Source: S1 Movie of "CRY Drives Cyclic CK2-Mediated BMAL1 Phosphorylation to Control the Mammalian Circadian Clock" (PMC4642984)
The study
The authors examine how the kinase CK2 phosphorylates the clock protein BMAL1 at serine 90, and what this does in the mammalian circadian clock. They use cultured cells and living slices of mouse liver and suprachiasmatic nucleus (SCN, the central clock in the brain).

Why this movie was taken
It follows one cultured SCN slice from a 4-8 week old mPER2-Luc mouse before and after 6 µM BMs90p, a 14 amino acid BMAL1 peptide designed to compete for phosphorylation at serine 90. The grey signal is PER2::LUC bioluminescence (brighter means more light from the reporter). Single panel, LV200 microscope, 48 min acquisition per image. Peptide was added around the reporter's trough (about CT2), 2 d 17 h into the recording. The caption calls this time zero, so the printed clock, which starts at 00:00 and ends at 003:00:00, appears to restart there; its format is probably days:hours:minutes. No scale bar is visible in the first and last frames.

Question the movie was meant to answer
Does the PER2::LUC signal across the SCN slice, and its daily pattern, differ before and after BMs90p, and if so how?

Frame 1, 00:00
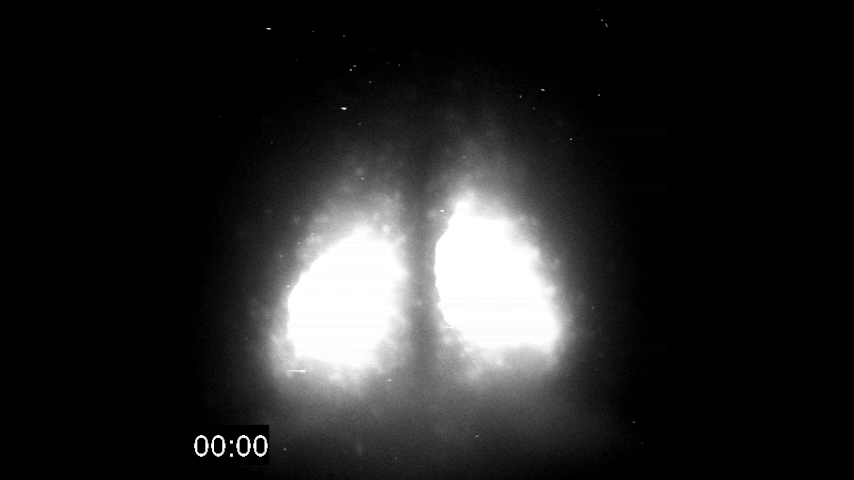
The paired suprachiasmatic nuclei, which flank the third ventricle at the base of the hypothalamus, are keeping circadian time in culture, and at the start of the recording they hold abundant PER2::LUC. From other work, each SCN neuron runs a feedback loop in which CLOCK:BMAL1 drives Per and Cry transcription, and PER and CRY proteins build up, repress that drive and are degraded over about a day. Coupling by neuropeptides such as VIP and by synapses keeps the neurons in step. Because luciferase is fused to PER2, light output follows PER2 protein.

CK2 phosphorylation of BMAL1 at serine 90 has been linked to BMAL1's nuclear accumulation. BMs90p should compete for that step, testing whether the running clock depends on it.

No peptide has been added if, as seems likely, this opening clock marks the recording's start. Both nuclei shine far above the midline and surrounding hypothalamus, with dimmer cell-sized spots at their margins, consistent with a high-PER2 phase. Fresh medium and luciferin could also raise early light. The cores are saturated, hiding regional differences and true peak height, and one frame cannot show whether signal is rising or falling.

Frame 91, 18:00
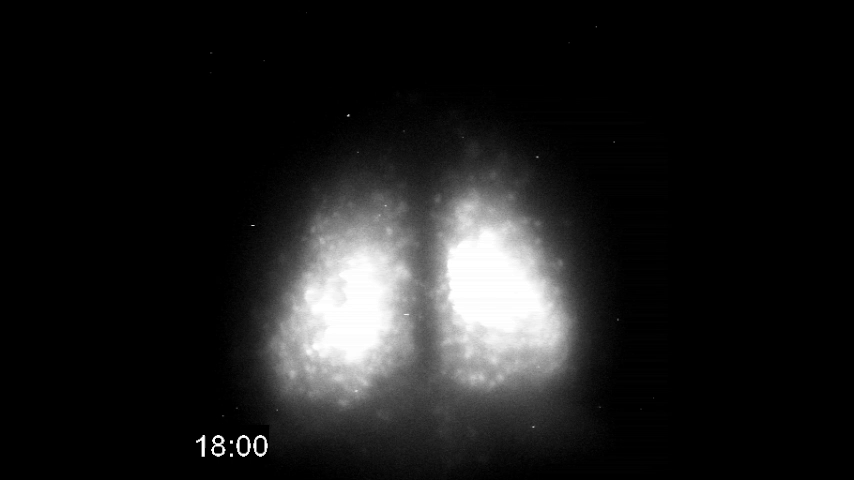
The SCN passes through its PER2 peak and then well into the falling phase, with no peptide yet added. After a small dip in the first hour, PER2::LUC rises in both nuclei to a peak at about 4–5 h, and the brightest zone in the left nucleus spreads outward and downward. The opening frame therefore caught the tissue close to its crest with PER2 still building up, and fading of fresh medium or luciferin alone would not give that rise.

From about 6 h loss outpaces synthesis, and the fall is steepest from about 12 to 18 h. By 18 h the left core is breaking up and the right has contracted, exposing cell-sized spots in both margins. The shared decline fits coupled neurons. In other work, PER–CRY repression of CLOCK:BMAL1 cuts new Per2 transcription while CK1-primed PER2 is ubiquitinated and degraded; that is probably happening here.

The margins drop out of saturation before the cores, perhaps from lower expression, thinner tissue or regional phase differences. The left nucleus dims more than the right during the fall. Because both cores began saturated, the right may simply have started higher, so this does not show a phase lag.

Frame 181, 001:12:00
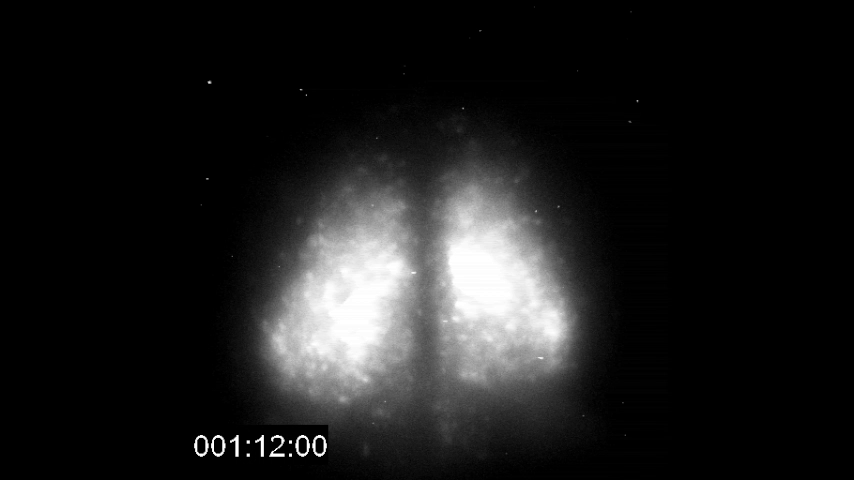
The SCN completes its PER2 trough and begins another cycle, still without peptide. PER2::LUC reaches its low at about 20 h, recovers slowly at first and then faster from about 25 h, and peaks in both nuclei at about 30–31 h, when the left core expands toward the midline. A second peak about 26 h after the first supports a self-sustained rhythm rather than reporter decay. As PER–CRY complexes are cleared, CLOCK:BMAL1 probably regains access to Per2 and synthesis again exceeds degradation.

The nuclei do not move as one block. The lower medial and ventral cells of the right nucleus crest first, at about 28 h, most other regions near 30–31 h, and the outer lower border of the left nucleus last, near 32–33 h. By 36 h both cores are contracting, yet that left outer border is still brighter than at 18 h. This favours real phase differences of a few hours over thin tissue alone. Ordered phase differences are normal in PER2::LUC slices, but their direction varies between studies and slice levels (PMC3017566). Saturated cores still prevent amplitude comparison.

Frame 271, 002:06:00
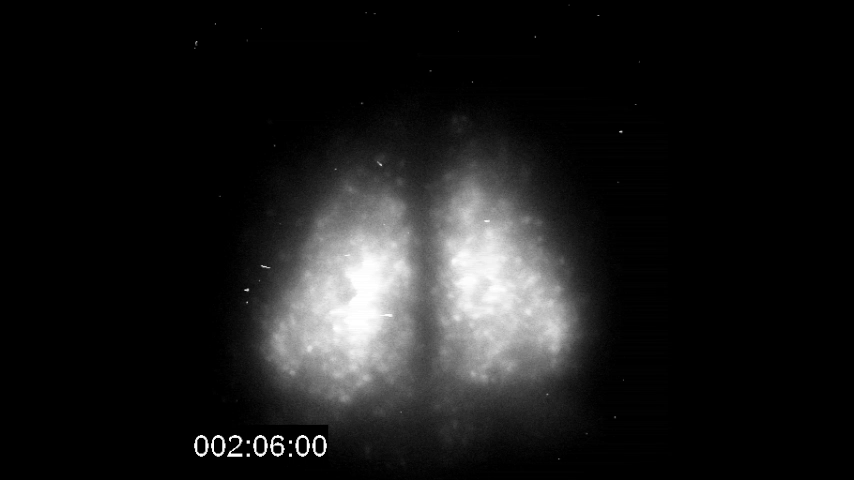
The SCN runs down its second PER2 wave and starts a third, with the peptide still about 11 h away if this clock began with the recording. PER2::LUC declines from 36 h to a trough at about 44 h in both nuclei, 24 h after the previous one, so the clock is keeping its rhythm. PER2 degradation probably outpaces synthesis first, then CLOCK:BMAL1 drive resumes.

Both nuclei turn upward together, but the left climbs further. Its core re-forms by 48–50 h and extends dorsally along its medial side by 54 h. The right core breaks up by about 44 h and brightens little, so the left now has the larger bright core. Within the right nucleus the lower medial cells crest first, at about 48–50 h, and are already dimming by 54 h while the dorsal cells and outer lower corner are still gaining PER2. The weaker right core therefore partly reflects its cells being spread over phase; a smaller amplitude could add to it.

Saturated areas are much smaller than in the previous cycle, perhaps from damping or luciferin depletion, so a later drop in light need not be due to peptide.

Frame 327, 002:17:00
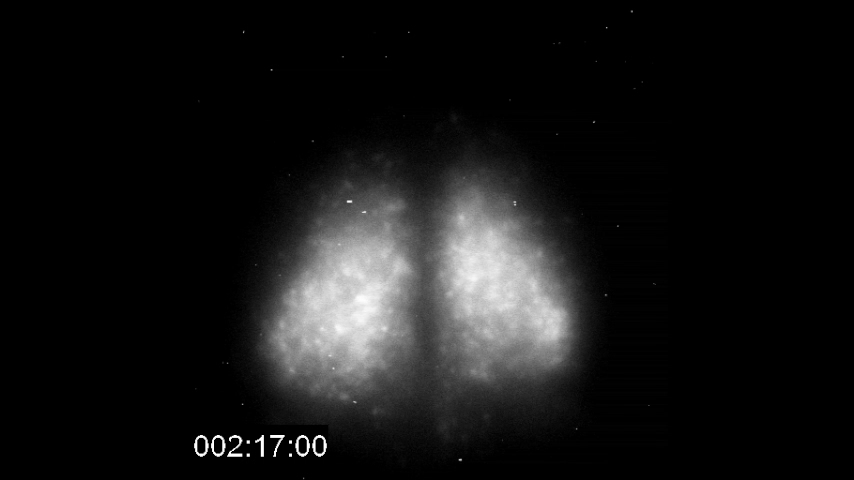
The SCN finishes its third PER2 wave and is on its falling limb when the peptide is due, so this whole decline is the slice's own clock at work. PER2::LUC holds near its peak until about 57 h, then falls in both nuclei; the saturated left core shrinks by 59 h and is gone by about 62 h. At 65 h light is still falling. With earlier lows at about 20 and 44 h, the next would be expected near 68 h, so addition comes shortly before the projected low, roughly as reported. PER–CRY repression and PER2 turnover are probably responsible, leaving CLOCK:BMAL1 about to restart Per2 transcription, the step BMs90p should test.

The regions fall in sequence. Lower medial and ventral cells of the right nucleus were dimming first and lose the most, dorsal cells crest near 55–57 h, and the outer lower corners crest last, near 57–58 h, which leaves the right corner bright at 65 h. The right nucleus as a whole turns down one to two hours before the left, so it slightly leads in this cycle. The nuclei now look similarly bright. Damping or luciferin depletion may still contribute to the low level.

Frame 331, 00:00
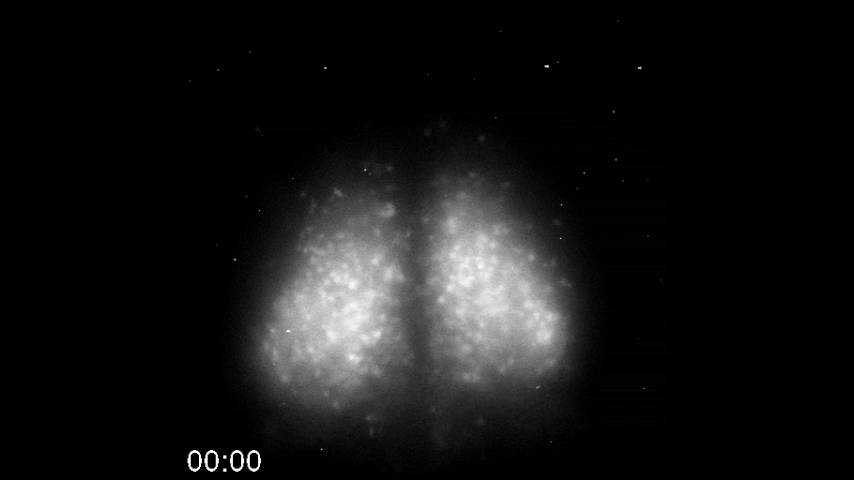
The SCN is low in PER2 as BMs90p goes on: the clock restarts here, marking peptide addition and confirming that everything before was the untreated baseline. PER2::LUC is a few per cent below its 65 h level, the lowest so far, and keeps its regional pattern, with the outer lower corner of the right nucleus bright and the dorsal tips dim. The tissue therefore survives handling, and no immediate effect of the peptide is visible. None would be expected yet: the peptide must enter cells and compete with BMAL1 for CK2, and any change in Per2 transcription must then alter PER2 protein, probably over hours.

Individual neurons now stand out as round spots, some much brighter than their neighbours, so cells hold unequal amounts of PER2 at this phase. The slice has shifted slightly and was probably refocused during addition, so this sharper graininess is not evidence of desynchrony. Baseline peaks came near 4–5, 30–31 and 55 h, so an undisturbed clock would begin rising within a few hours and peak about 14–16 h from now.

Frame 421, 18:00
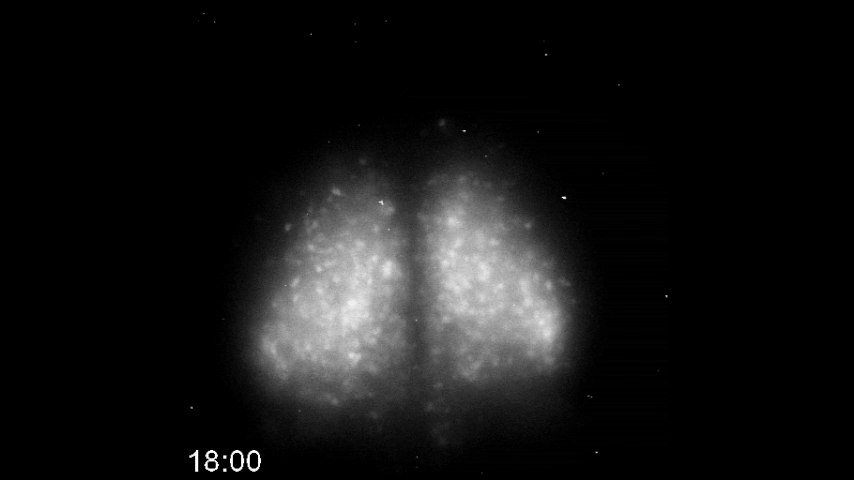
The SCN still makes a full PER2 wave in its first cycle with BMs90p, but an early one. PER2::LUC starts to rise within an hour or two and peaks at about 9–10 h. In regions that are not saturated the rise is about a quarter, compared with about a fifth in each of the two previous untreated cycles, and it takes a similar 9–10 h. The baseline's large saturated cores do not re-form, but light had already fallen from cycle to cycle before peptide, so that alone does not show a weaker clock. By 18 h PER2::LUC is back near its starting level. BMAL1 already in the nucleus may be carrying this wave, or the peptide may need time to act; neither is visible here.

This peak comes only about 20 h after the last one if no recording time is missing. Handling could have advanced the rhythm, since medium exchange can shift Per2 rhythms in adult SCN slices (PMC6170461), and there is no vehicle control to separate that from the peptide.

Spatial order persists. The right core crests by about 6 h and the left by 8 h, lower medial and ventral cells crest near 8 h and dim most by 18 h, and dorsal cells crest at 11–12 h. The right outer corner stays bright to 18 h, and a cell on the left dorsolateral border peaks at 13–14 h. Coupling is not obviously lost.

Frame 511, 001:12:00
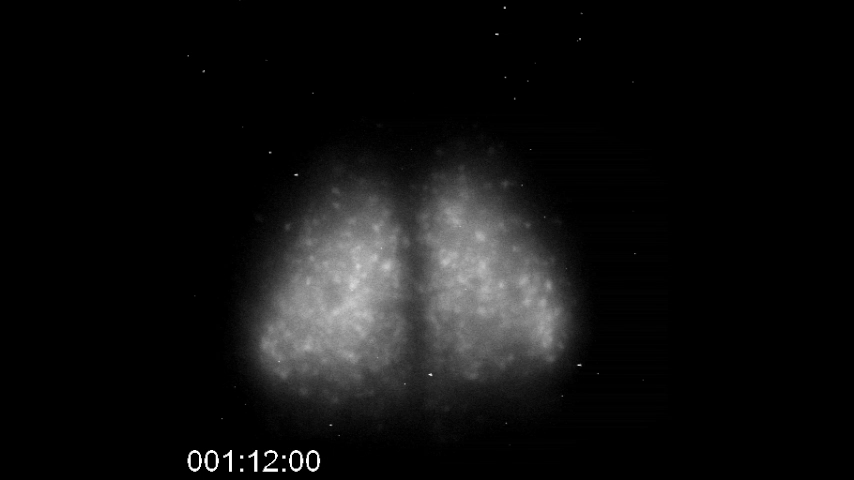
The SCN's overall PER2 rhythm now flattens, although part of the tissue keeps cycling. PER2::LUC falls from 18 h to about 27–28 h, pauses until about 33 h, then slips again. A second wave would be due about a day after the 9–10 h peak, and for the slice as a whole it is only this shoulder.

By region there is a real but small wave. Upper medial cells of the left nucleus rise about 10% from 26 h to 35 h, against about 25–30% in the preceding waves. Dorsal cells on both sides and the left outer border rise by several per cent. Meanwhile the cores and ventral cells keep falling, and the right outer corner declines. Single bright cells in that corner peak at about 20–24 h, just as the upper medial cells approach their low. The flat whole-slice signal therefore comes from smaller regional waves that also no longer line up.

Luciferin depletion could lower total light, but it would not by itself shrink a percentage rise or spread its timing. If serine 90 is blocked, weak CLOCK:BMAL1 drive could shrink each cell's PER2 wave, and weak cellular clocks may also hold phase less well. Many cells still glow and the tissue shows no collapse, so PER2 production has probably not stopped.

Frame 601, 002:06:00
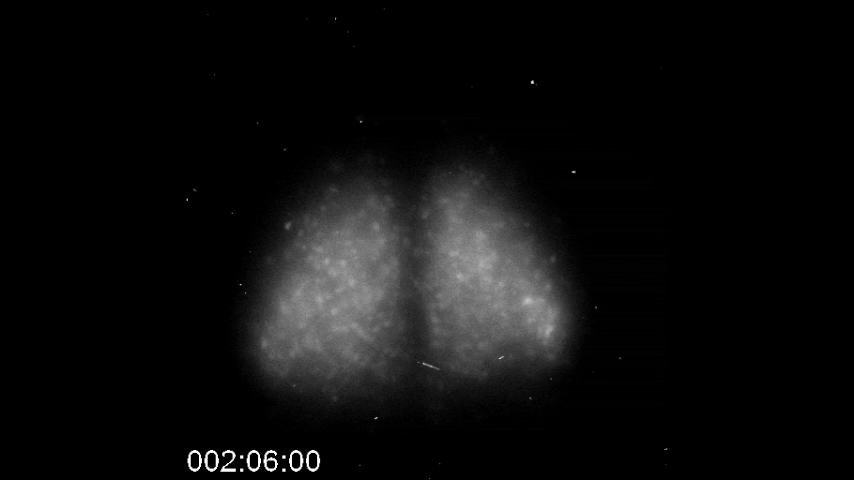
The SCN as a whole goes through another low without a clear PER2 wave, while its cells run on different schedules. PER2::LUC sinks from 36 h to about 50 h, most clearly in the left nucleus, where the bright medial band dissolves, then is level or rises very slightly to 54 h. The first treated peak at 9–10 h would place the next-but-one near 58 h, so the slice is only just entering the expected rise.

A small rhythm remains. Upper medial cells of the left nucleus bottom out at 50–51 h, about a day after their low at 26 h, and have begun to climb by 54 h. Lower medial cells of the right nucleus turn earlier, from a low at about 45 h, and refill by about a tenth. Some cells in the right outer corner brighten to a peak near 48–50 h, when the upper medial cells are at their lowest, about a day after their own peak at 20–24 h. The left dorsolateral cell, which peaked at 13–14 h and dimmed around 28–32 h, brightens again and stays bright from about 40 h through 52 h.

These cells still make PER2 in daily waves, but out of step. That is direct evidence of phase spread, consistent with weakened coupling or with individual clocks drifting. The steady downward drift fits low Per2 synthesis, but could also include luciferin depletion or declining slice health.

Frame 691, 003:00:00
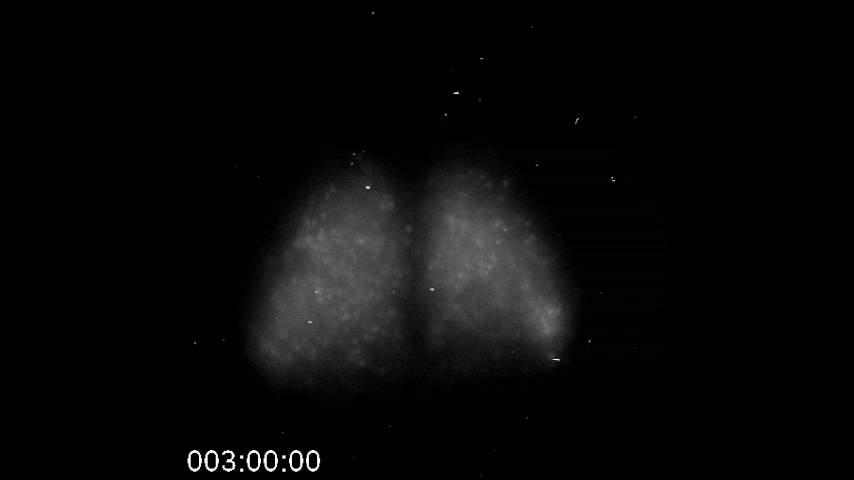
The SCN ends its third day in peptide with a faint, local PER2 wave, then sinks to its lowest level yet. For the whole slice PER2::LUC is nearly level from 54 to about 59 h. Upper medial cells of the left nucleus, however, crest at about 60 h, roughly 14% above their 50 h low, and dorsal cells on both sides and the left outer border crest at 60–62 h with smaller rises. These crests come about a day after the small ones near 35 h, so a reduced daily rhythm survives there. Lower medial cells of the right nucleus crest earlier, at about 55–57 h, and then darken again, while the cores and ventral cells only fall.

From 60 to 72 h light drops by about 40%, the steepest proportional fall of the recording. It comes when a daily clock would be heading for its low, but every region falls together and ventral cells lose about two-thirds of their light, so luciferin depletion or declining slice health probably adds to it. Dorsal cells lose least, the right outer corner stays among the brightest areas, and the left dorsolateral cell fades by about 64–68 h.

Overall, robust daily waves before BMs90p continue for one full cycle, then shrink and fall out of step across the tissue. That is consistent with serine 90 phosphorylation sustaining CLOCK:BMAL1 drive, but one slice without vehicle or washout cannot prove it.

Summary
SCN neurons keep time through a feedback loop: CLOCK:BMAL1 drives Per and Cry, PER–CRY complexes repress that drive, and PER2 turnover releases it. Coupling aligns the cells. PER2::LUC reports PER2 protein; the loop steps themselves are known from other work.

Before peptide, both nuclei made three PER2 waves. Peaks came near 4–5 h, 30–31 h and 55 h, with lows near 20 h and 44 h, and light was still falling at 65 h. Ventral and lower medial cells of the right nucleus crested first and the outer lower borders last, mostly within a few hours. The saturated area shrank from cycle to cycle, so some damping or luciferin loss preceded treatment.

BMs90p was added late in the third decline, where the clock restarts. PER2 rose almost at once to a peak at 9–10 h, a wave as large in proportion as the two before it but early, about 20 h after the last peak. Whole-slice PER2 then fell to 27–28 h, made only a shoulder to 33 h, sank to a low at about 50 h, stayed level to 59 h and fell by about 40% to 72 h. Upper medial and dorsal cells still made small waves cresting near 35 h and 60 h, while other cells cycled at different times or only declined.

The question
Yes, they differ, but not from the first cycle. Untreated tissue rebuilt PER2 about daily and largely in step. Treated tissue made one full, early wave, after which the whole-slice rhythm nearly disappeared. Upper medial cells of the left nucleus rose about 25–30% in the last untreated and first treated waves, then only 10–14% in the next two. Phases also spread: across unsaturated patches of tissue, phase agreement (1 means identical timing) was about 0.9 before peptide and about 0.55 from 12 to 59 h after it. So both lost amplitude and lost synchrony contribute. Falling light alone would explain neither.

The movie shows the before–after difference but not its cause. It has one slice, no vehicle, scrambled-peptide or washout control, and saturated early cores. BMAL1 phosphorylation was not seen. Weakened CLOCK:BMAL1 drive is a likely explanation; handling could have shifted the first treated wave, and slice ageing could add to the later loss.

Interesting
1. Cells fall out of step after peptide. Some cells in the right outer corner peak near 20–24 h and 48–50 h, when upper medial cells are near their lows. Confidence is good that these phases differ and low on why. Traces of the same cells in vehicle-treated slices, and added VIP, would test whether the peptide weakens coupling or the cells' own clocks.

2. The rhythm survives longest in upper medial and dorsal cells, while cores and ventral cells flatten. Confidence is moderate, with two small waves. Less peptide uptake, a stronger local clock or AVP identity could explain it; labelled peptide, AVP/VIP staining and a constitutive luciferase could distinguish these.

3. The first treated wave is undiminished and peaks about five hours early. The peptide may act slowly, and handling at this phase may advance the clock; medium exchange can shift Per2 rhythms in adult slices (PMC6170461). A vehicle addition at the same phase and several peptide addition times would test this.

4. Many cells still glow after the rhythm flattens, so PER2 production probably continues. Residual CLOCK:BMAL1 could drive it, or cAMP–CREB input. Bmal1-null SCN slices still express PER2 in variable, network-dependent rhythms (PMC2953532), so loss of BMAL1 drive need not silence PER2. Bmal1-null slices given peptide and cycloheximide decay curves would test the source.

